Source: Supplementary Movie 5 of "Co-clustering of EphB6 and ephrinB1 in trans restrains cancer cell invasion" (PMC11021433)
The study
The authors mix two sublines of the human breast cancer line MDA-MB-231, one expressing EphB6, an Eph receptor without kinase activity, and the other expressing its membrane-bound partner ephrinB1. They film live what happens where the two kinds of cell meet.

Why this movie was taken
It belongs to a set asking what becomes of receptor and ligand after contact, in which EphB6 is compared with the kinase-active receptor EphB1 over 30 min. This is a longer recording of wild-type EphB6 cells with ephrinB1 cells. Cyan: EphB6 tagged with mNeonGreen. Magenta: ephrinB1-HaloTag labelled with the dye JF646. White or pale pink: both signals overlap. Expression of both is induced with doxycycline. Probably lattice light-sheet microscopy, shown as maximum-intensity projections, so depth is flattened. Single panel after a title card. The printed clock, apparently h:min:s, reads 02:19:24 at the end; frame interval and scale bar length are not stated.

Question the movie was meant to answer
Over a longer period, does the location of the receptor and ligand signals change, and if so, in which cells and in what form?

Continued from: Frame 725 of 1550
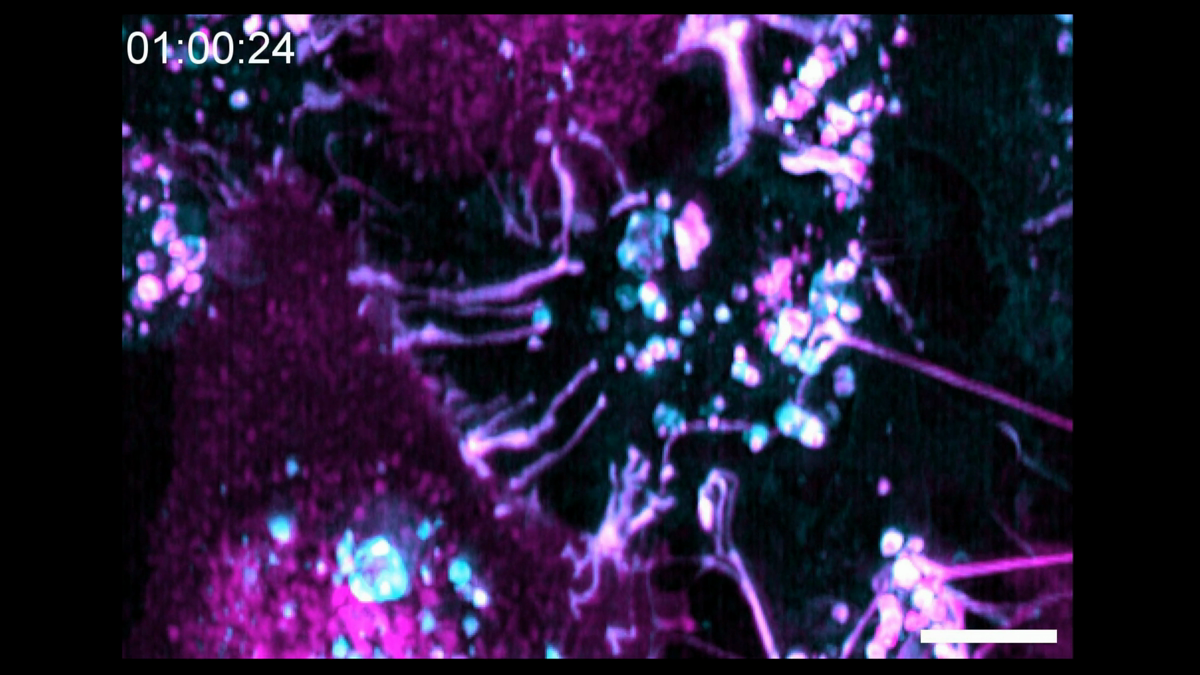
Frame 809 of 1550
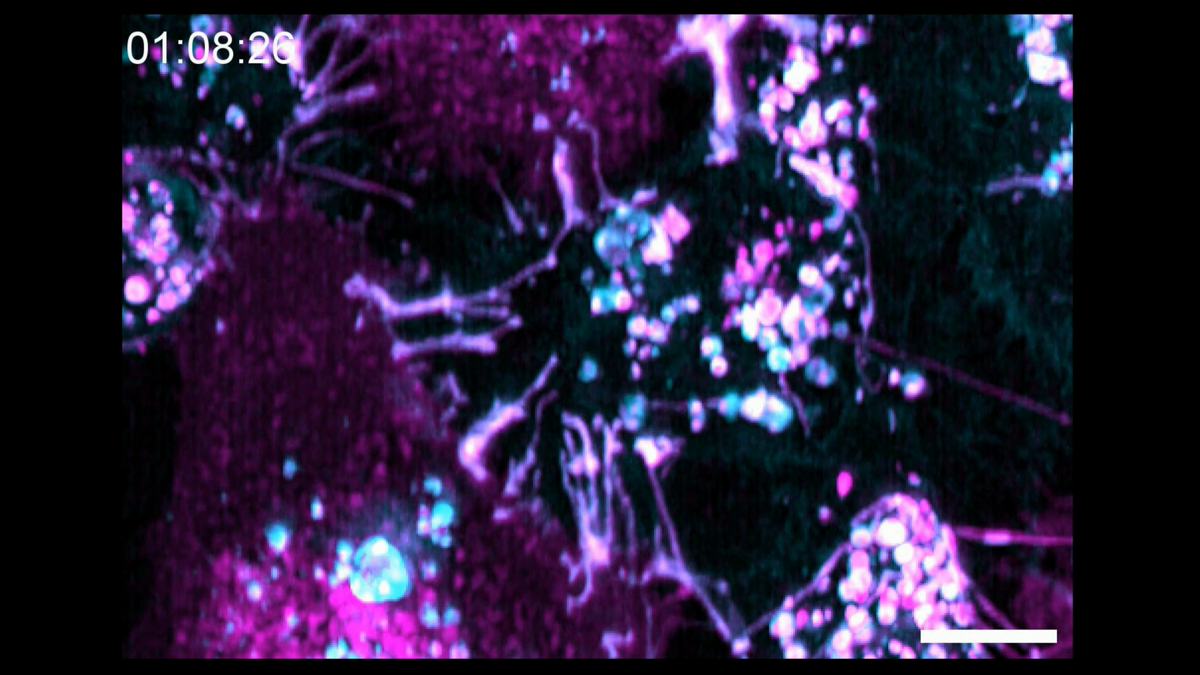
The EphB6 cells are drawing into more compact shapes, pulling bound membrane into threads without clearly releasing it. At the left edge, the second EphB6 cell rounds up, with a curved rim surrounding its dual-labelled bodies. At lower right, a dome packed with similar bodies advances into view behind its own dual-labelled edge, showing that the group seen there earlier belongs to another, arriving EphB6 cell. These arrangements favour bodies inside EphB6 cells, though projection cannot settle depth.

The curled strand gives the best candidate intermediate: its loop moves to the central EphB6 cell's process, compacting into a dense head by about 1:04 while its stalk narrows to a single thread. That could be membrane being gathered for engulfment, or just collapse under tension; the thread still holds at 1:08.

The neighbouring brush straightens into long parallel fibres as the process's link to it fades, and the far-side ephrinB1-rich fibre thins, probably through stretching or membrane drainage. The EphB6-rich bodies over the lower left ephrinB1 cell persist.

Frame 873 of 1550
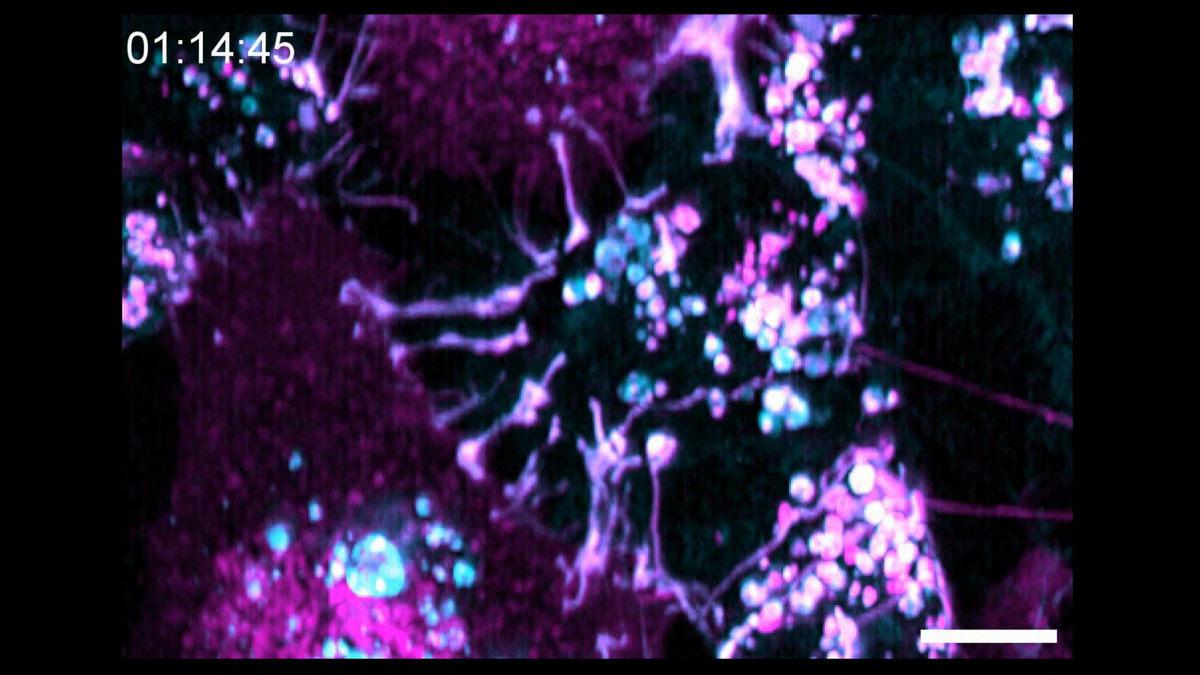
EphB6-ephrinB1 membrane keeps condensing at the contacts without being cut free. The best candidate intermediate rounds from a triangular head into a smooth ball by about 1:11, as membrane tension would do to slack or gathered material, yet its straight thread still ties it to the outer contact at 1:14:45. It could be stalled engulfment or simply a beaded tether. The neighbouring brush zips from parallel fibres into a branched trunk, probably as membranes adhere sideways under tension. A continuous fibre from this brush to the vesicle groups is visible from about 1:09, so the fading link I described was not a break.

The lower-right EphB6 cell advances toward the central cell, dragging its edge strand and bodies along. An ephrinB1-rich body that had been wandering in the gap ahead of it drops onto the edge strand at about 1:11:40 and stays there. Bodies can therefore arrive at a strand from outside, which is encounter and not budding or uptake. The left-edge EphB6 cell loses its curved rim, so its rounding was probably transient. More dual-labelled bodies enter at upper right, probably with another EphB6 cell.

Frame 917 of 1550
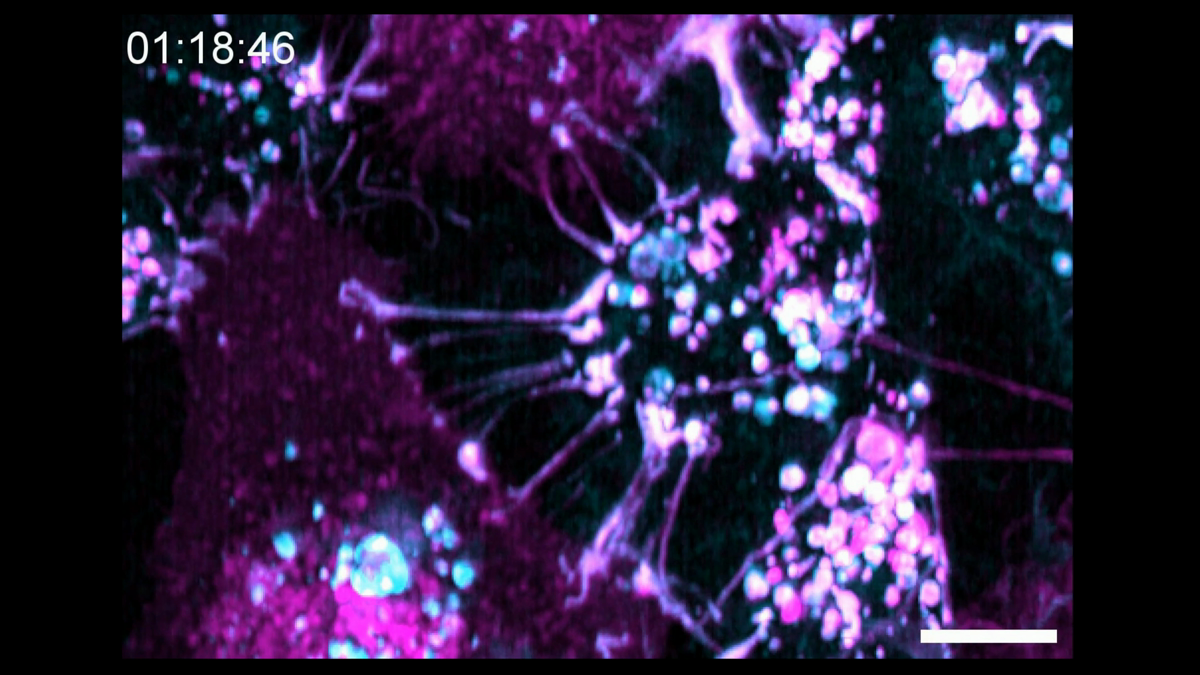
The central EphB6 cell pulls in its near edge and carries most of the clustered EphB6-ephrinB1 with it. The left ephrinB1 cell's border hardly moves, so the contraction is probably actomyosin-driven in the EphB6 cell. Most of the pull comes between about 1:15 and 1:17, then slows. Thick strands become compact heads at the EphB6 cell's edge, trailing thin, straight fibres back to fixed points on the ephrinB1 cell; the upper ephrinB1 cell's strands are drawn in similarly. One strand splits its load, leaving a bead at the ephrinB1 border.

This asymmetry could prepare membrane for trans-endocytosis into EphB6 cells, but the heads remain distinct from the nearby vesicle-like bodies, and none clearly detaches. The smooth ball turns irregular and crowds against the brush's contracted top while keeping its thread, weakening my stalled-engulfment reading in favour of a tension-shaped bead.

At the lower-right EphB6 cell's tip, looped ephrinB1-rich membrane gives way to a large rounded body, perhaps vesicle swelling or membrane collapse.

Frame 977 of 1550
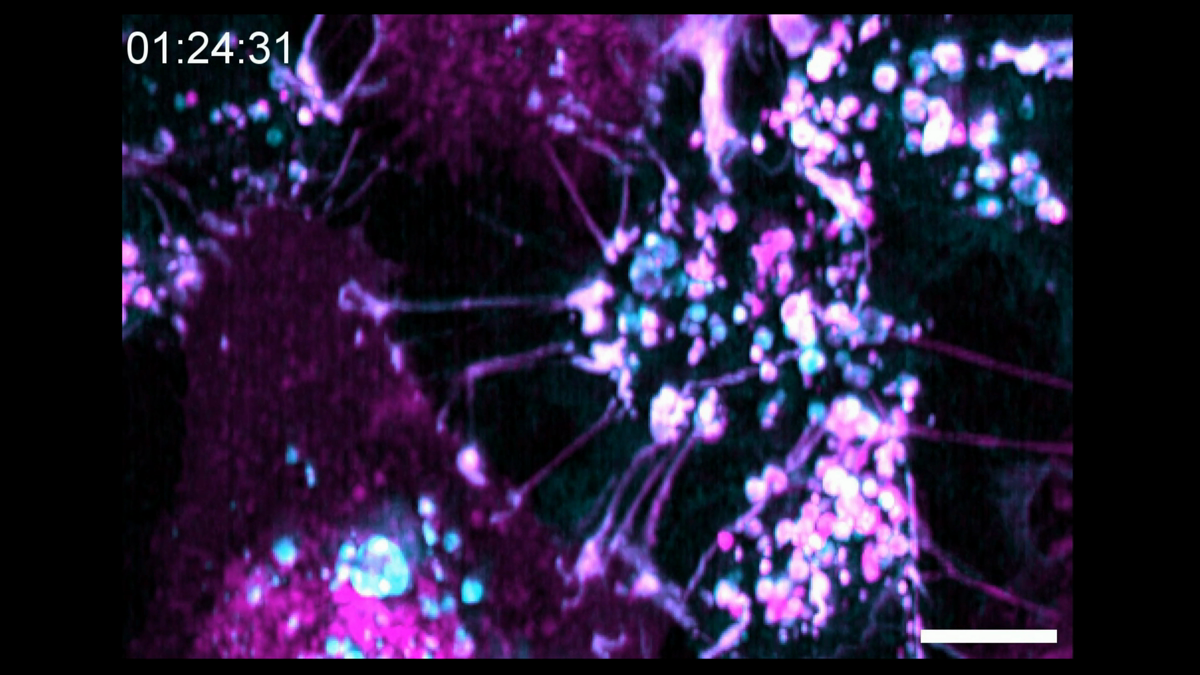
The central EphB6 cell is now collecting contact membrane at its edge, while the tethers supplying it thin out. The brush's contracted top and the neighbouring ball tighten into two lumpy heads by about 1:21-1:22, and the trunk below parts into slender fibres still rooted on the ephrinB1 side. This reverses the earlier zippering. Several parallel fibres higher up are reduced to fewer, one of them sharply bent. Continued actomyosin pulling probably draws EphB6-ephrinB1 membrane into the heads; some fibres may have merged or let go. The heads remain tethered, so uptake is still unproven.

The upper ephrinB1 cell's thick strand also narrows at its foot. A round dual-labelled body ends up beside it, but it was already separate near the vesicle group at about 1:21:38, so it need not be a fresh bud.

At the lower-right EphB6 cell's tip, the large rounded body gives way to smaller bodies after about 1:22, suggesting fission, shrinkage or overlying vesicles. The EphB6-rich bodies over the left ephrinB1 cell persist.

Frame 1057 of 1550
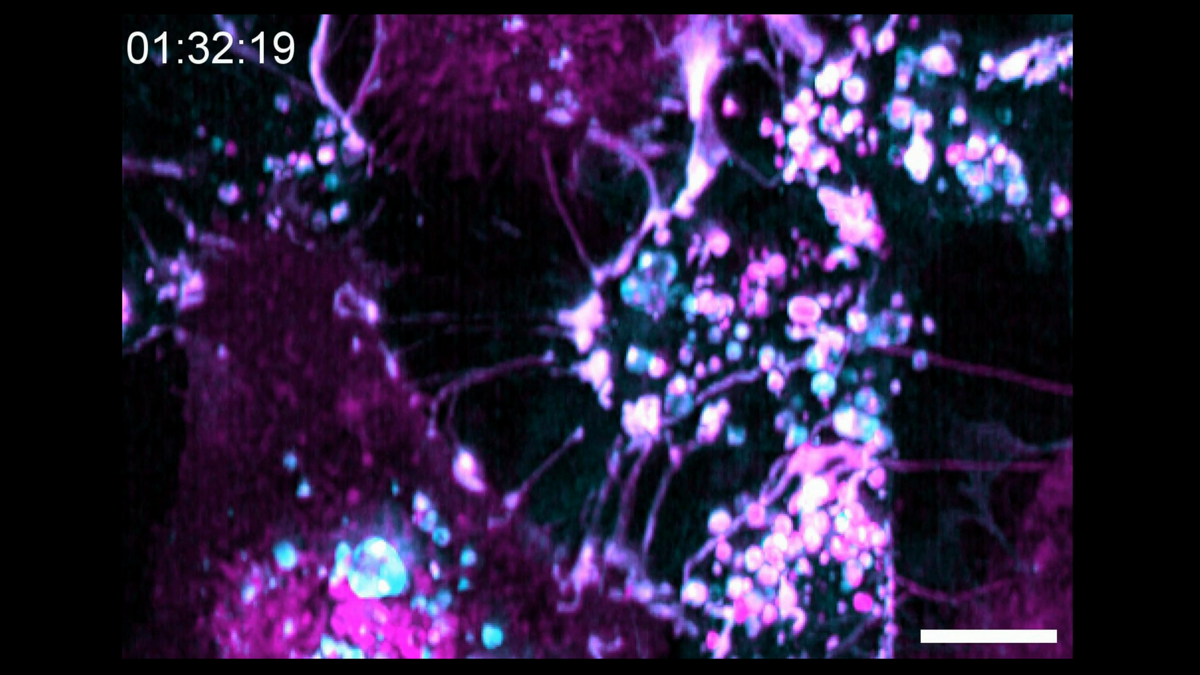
A contact tether has now come apart, the clearest separation so far. The diagonal fibre joining the left ephrinB1 cell to a head at the EphB6 cell's edge loses its link between about 1:26 and 1:27. Its remnant, still rooted on the ephrinB1 cell, then bends and straightens with a free end. Tension probably broke the membrane or its adhesion near the EphB6 side, leaving most clustered EphB6-ephrinB1 with the EphB6 cell. This could be a step before engulfment, but the other heads stay at the edge.

The paired fibres above also fade to faint threads, and the brush's fibres neck just below their heads, probably as membrane drains or detaches. Not everything lets go: the upper ephrinB1 cell's thick strand swings over from about 1:28 and joins the edge heads in a continuous line.

At the lower-right EphB6 cell's tip, an ephrinB1-rich sheet spreads by about 1:27, then folds into strands. Its fibres lead toward an ephrinB1 cell advancing into view, making surface membrane under tension likelier than vesicle swelling.

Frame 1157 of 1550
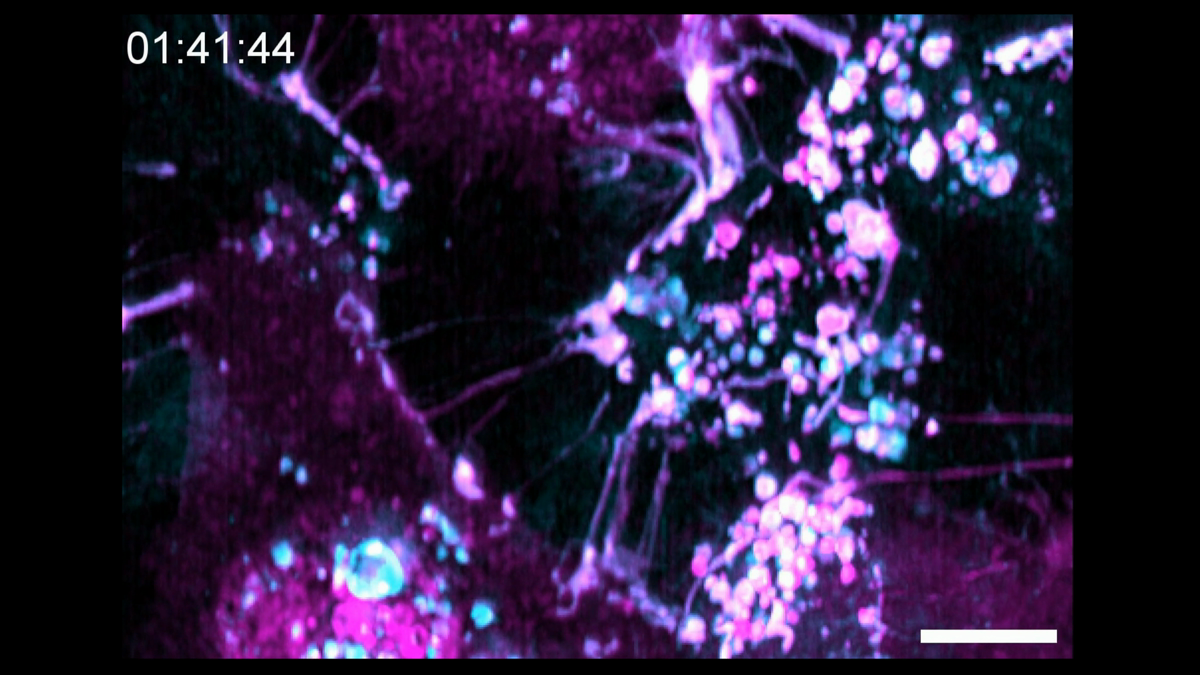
Several tethers are letting go while dual-labelled round bodies remain, but release and engulfment still look like separate steps. A thin fibre from the upper ephrinB1 cell bows out, then leaves the edge heads by about 1:37. The thick strand beside it also parts from them, so that join was temporary. Tension or weak adhesion probably gives way. The left ephrinB1 cell's arched fibre instead straightens onto the lower head, so pulling continues.

At the lower-right EphB6 cell, the ephrinB1-rich sheet at the tip narrows to a loop by about 1:35-1:38, then largely vanishes, and the edge strand fades, leaving packed round bodies. That fits strands being taken up as vesicles, but drainage or retraction would look the same.

Inside the central EphB6 cell, a short rod appears against an ephrinB1-rich body at about 1:35:30 and lies apart from it within 20 s, consistent with tubule fission or a passing encounter. The large speckled EphB6-rich body loses its rounded lobes, perhaps by collapse or fission.

Other EphB6 cells are closing on the left ephrinB1 cell. Dual-labelled bodies of the upper-left EphB6 cell crowd over its upper tip, led by a strand along the upper ephrinB1 cell. On its far side, dim EphB6-cell membrane arrives by about 1:38 and overlaps ephrinB1 in a patch by 1:41, probably a fresh contact clustering within minutes.

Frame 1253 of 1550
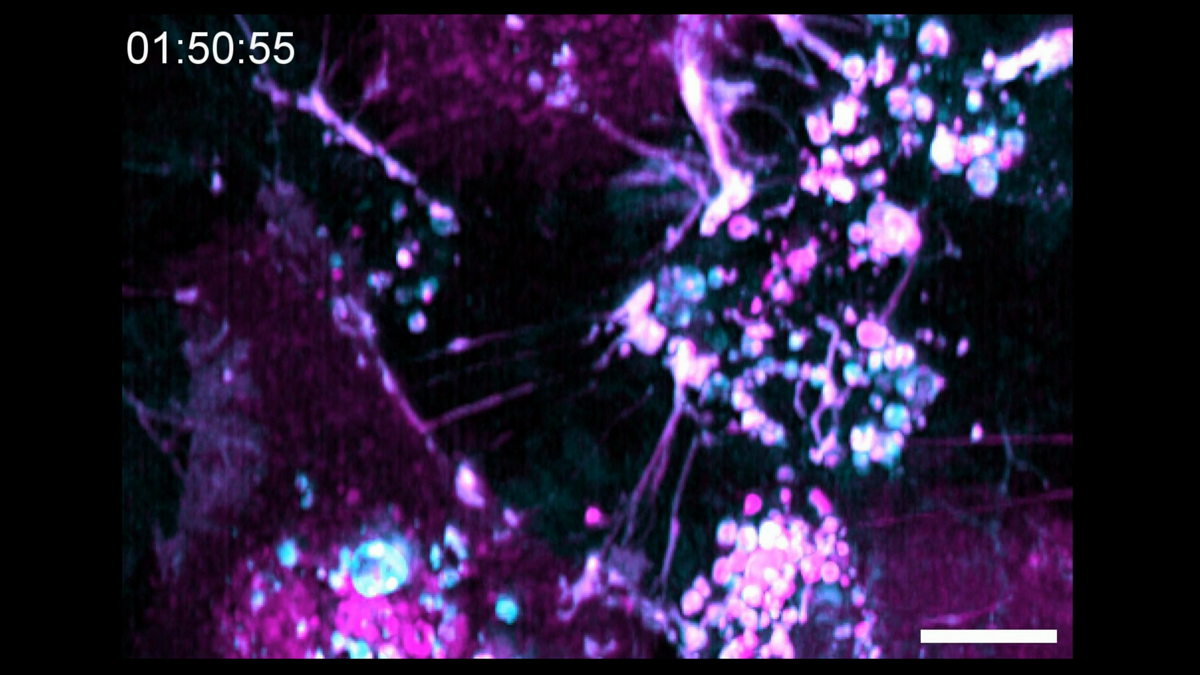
The central EphB6 cell's interior becomes more tubular. From about 1:43, short dual-labelled rods extend and join into branched tubules running between round bodies; one meets the ephrinB1-rich ring-shaped body at about 1:46, and the two lie apart again from about 1:48. This fits endosomal tubulation, perhaps sorting cargo for recycling or degradation, although chance overlap is possible. Rods therefore touch and part repeatedly, which weakens my earlier fission reading.

At the cell's edge, tethers keep releasing. The left ephrinB1 cell's arched fibre loses its link to the head early and remains a shortened stub, while the upper strand's tail draws back into a blunt mass. The lower head compacts as brush fibres bundle beneath it, still without visible entry.

The contact on the left ephrinB1 cell's far side, already co-labelled at the start of this interval, spreads and becomes lacy, suggesting continued receptor-ligand clustering. Meanwhile the upper-left EphB6 cell pushes into the gap between the two ephrinB1 cells: its dual-labelled strand lengthens along the upper one, and a row of its bodies descends beside the left one. The lower-right EphB6 cell's bodies pull back into a tight, rounded pack, opening a gap from the central cell.

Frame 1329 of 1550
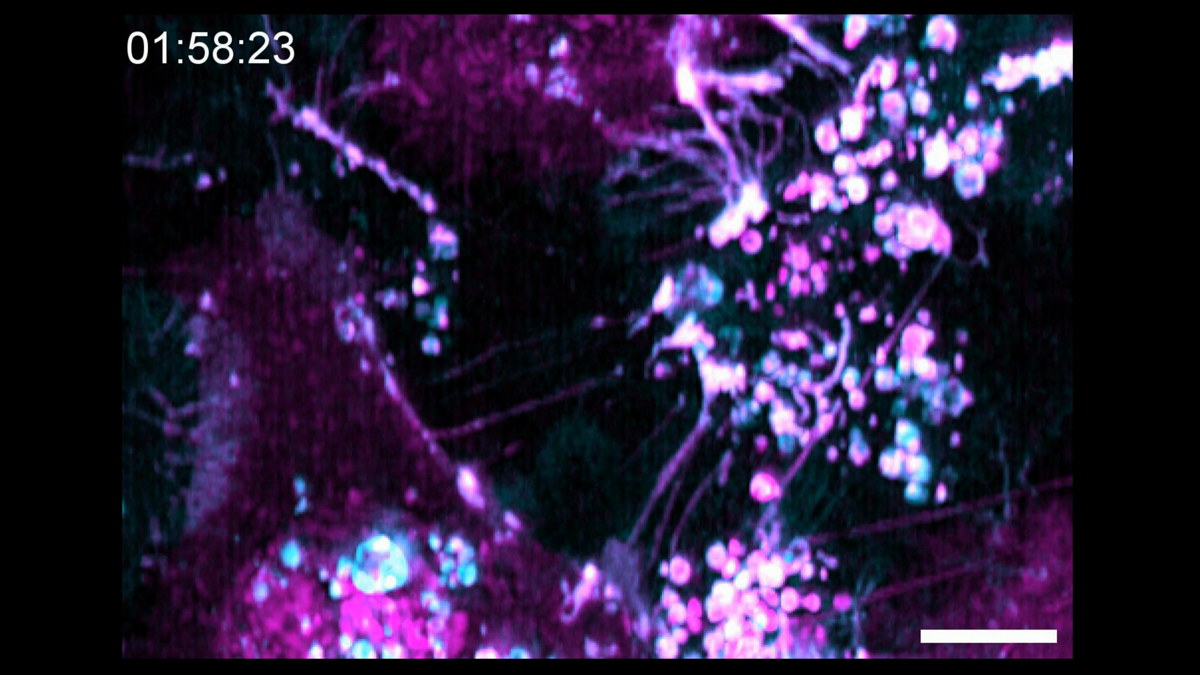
The central EphB6 cell's longest dual-labelled tubule grows out of the vesicle region and becomes a bridge to its neighbours. It lengthens steadily from 1:51 to 1:56, meets the lower-right EphB6 cell's pack and a fibre from the ephrinB1 cell beside it at about 1:57, then gives way to a straight, taut-looking strand by 1:58:23. An intracellular endosomal tubule should not end up spanning cells, so at least part of what I called endosomal tubulation was probably surface membrane or a thin protrusion.

At the edge, the upper head shrinks into thinner pieces while the lower one broadens inward beside the vesicles. That fits membrane being drawn inward, but flattening or overlap would look similar, and fibres remain attached. The upper ephrinB1 cell's contact frays into a fan of fibres.

The newer contact on the left ephrinB1 cell's far side narrows into a band with fine spikes toward the EphB6 cell, repeating the earlier patch-to-fibre sequence and supporting tension-driven remodelling.

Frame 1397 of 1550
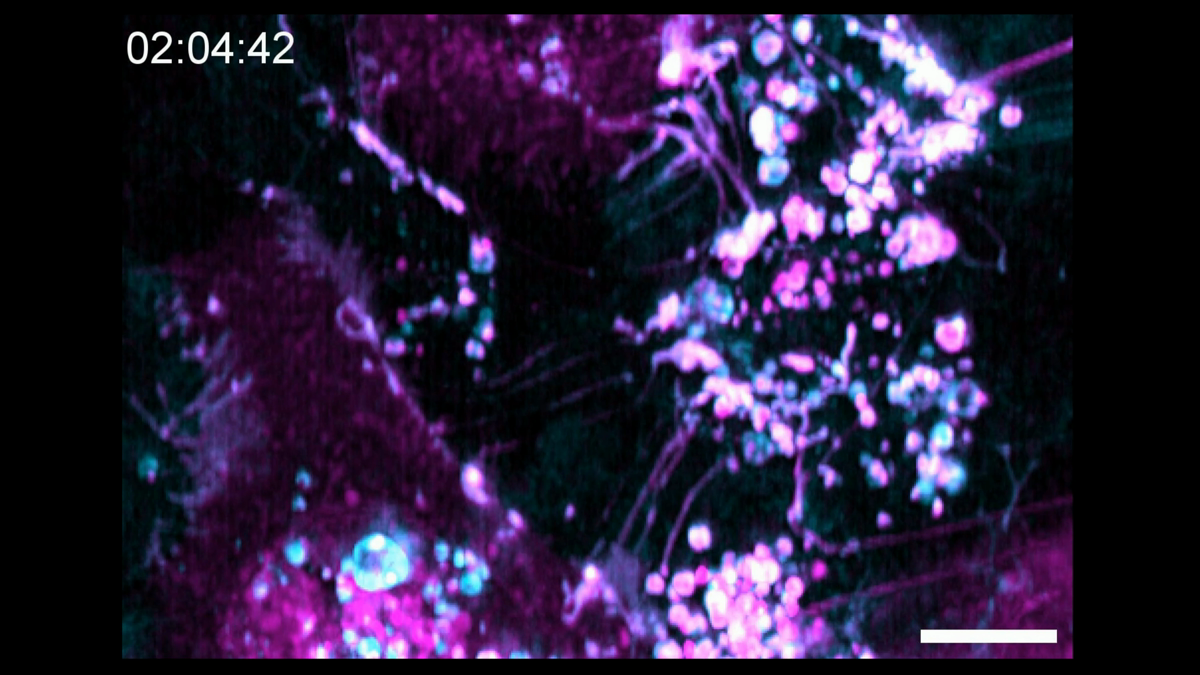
Clustered EphB6-ephrinB1 membrane is being hauled in from contacts beyond the upper right of the field, repeating the compaction seen at the near edge. Two thick strands are involved. One was already in view and shifts inward after about 2:01; a second enters from the field edge at about 1:59 and crumples against the dual-labelled bodies by about 2:04. A straight, ephrinB1-rich fibre now trails from the first to the field edge. Tension from the EphB6 side probably reels in bound membrane while the ephrinB1 side stays anchored. This places contact membrane beside the vesicle-like bodies, a plausible route to uptake, but touching in projection is not entry.

A dual-labelled strand also breaks. The upper-left EphB6 cell's strand along the upper ephrinB1 cell necks at about 1:59:30 and lies in two pieces by 2:00:44, next to that cell's row of round bodies. Stretching or scission could do this.

The tubule-like bridge swings off the lower-right EphB6 cell's pack and, by about 2:02-2:03, forms a bent link to the ephrinB1 cell's fibre. This strengthens its reading as surface membrane under tension. The fine fibre below the large ephrinB1-rich body fades by about 2:04, as do fibres from the left ephrinB1 cell. That cell's upper tip shrinks back to a fringed border, while its newer far-side contact splits into longer spikes.

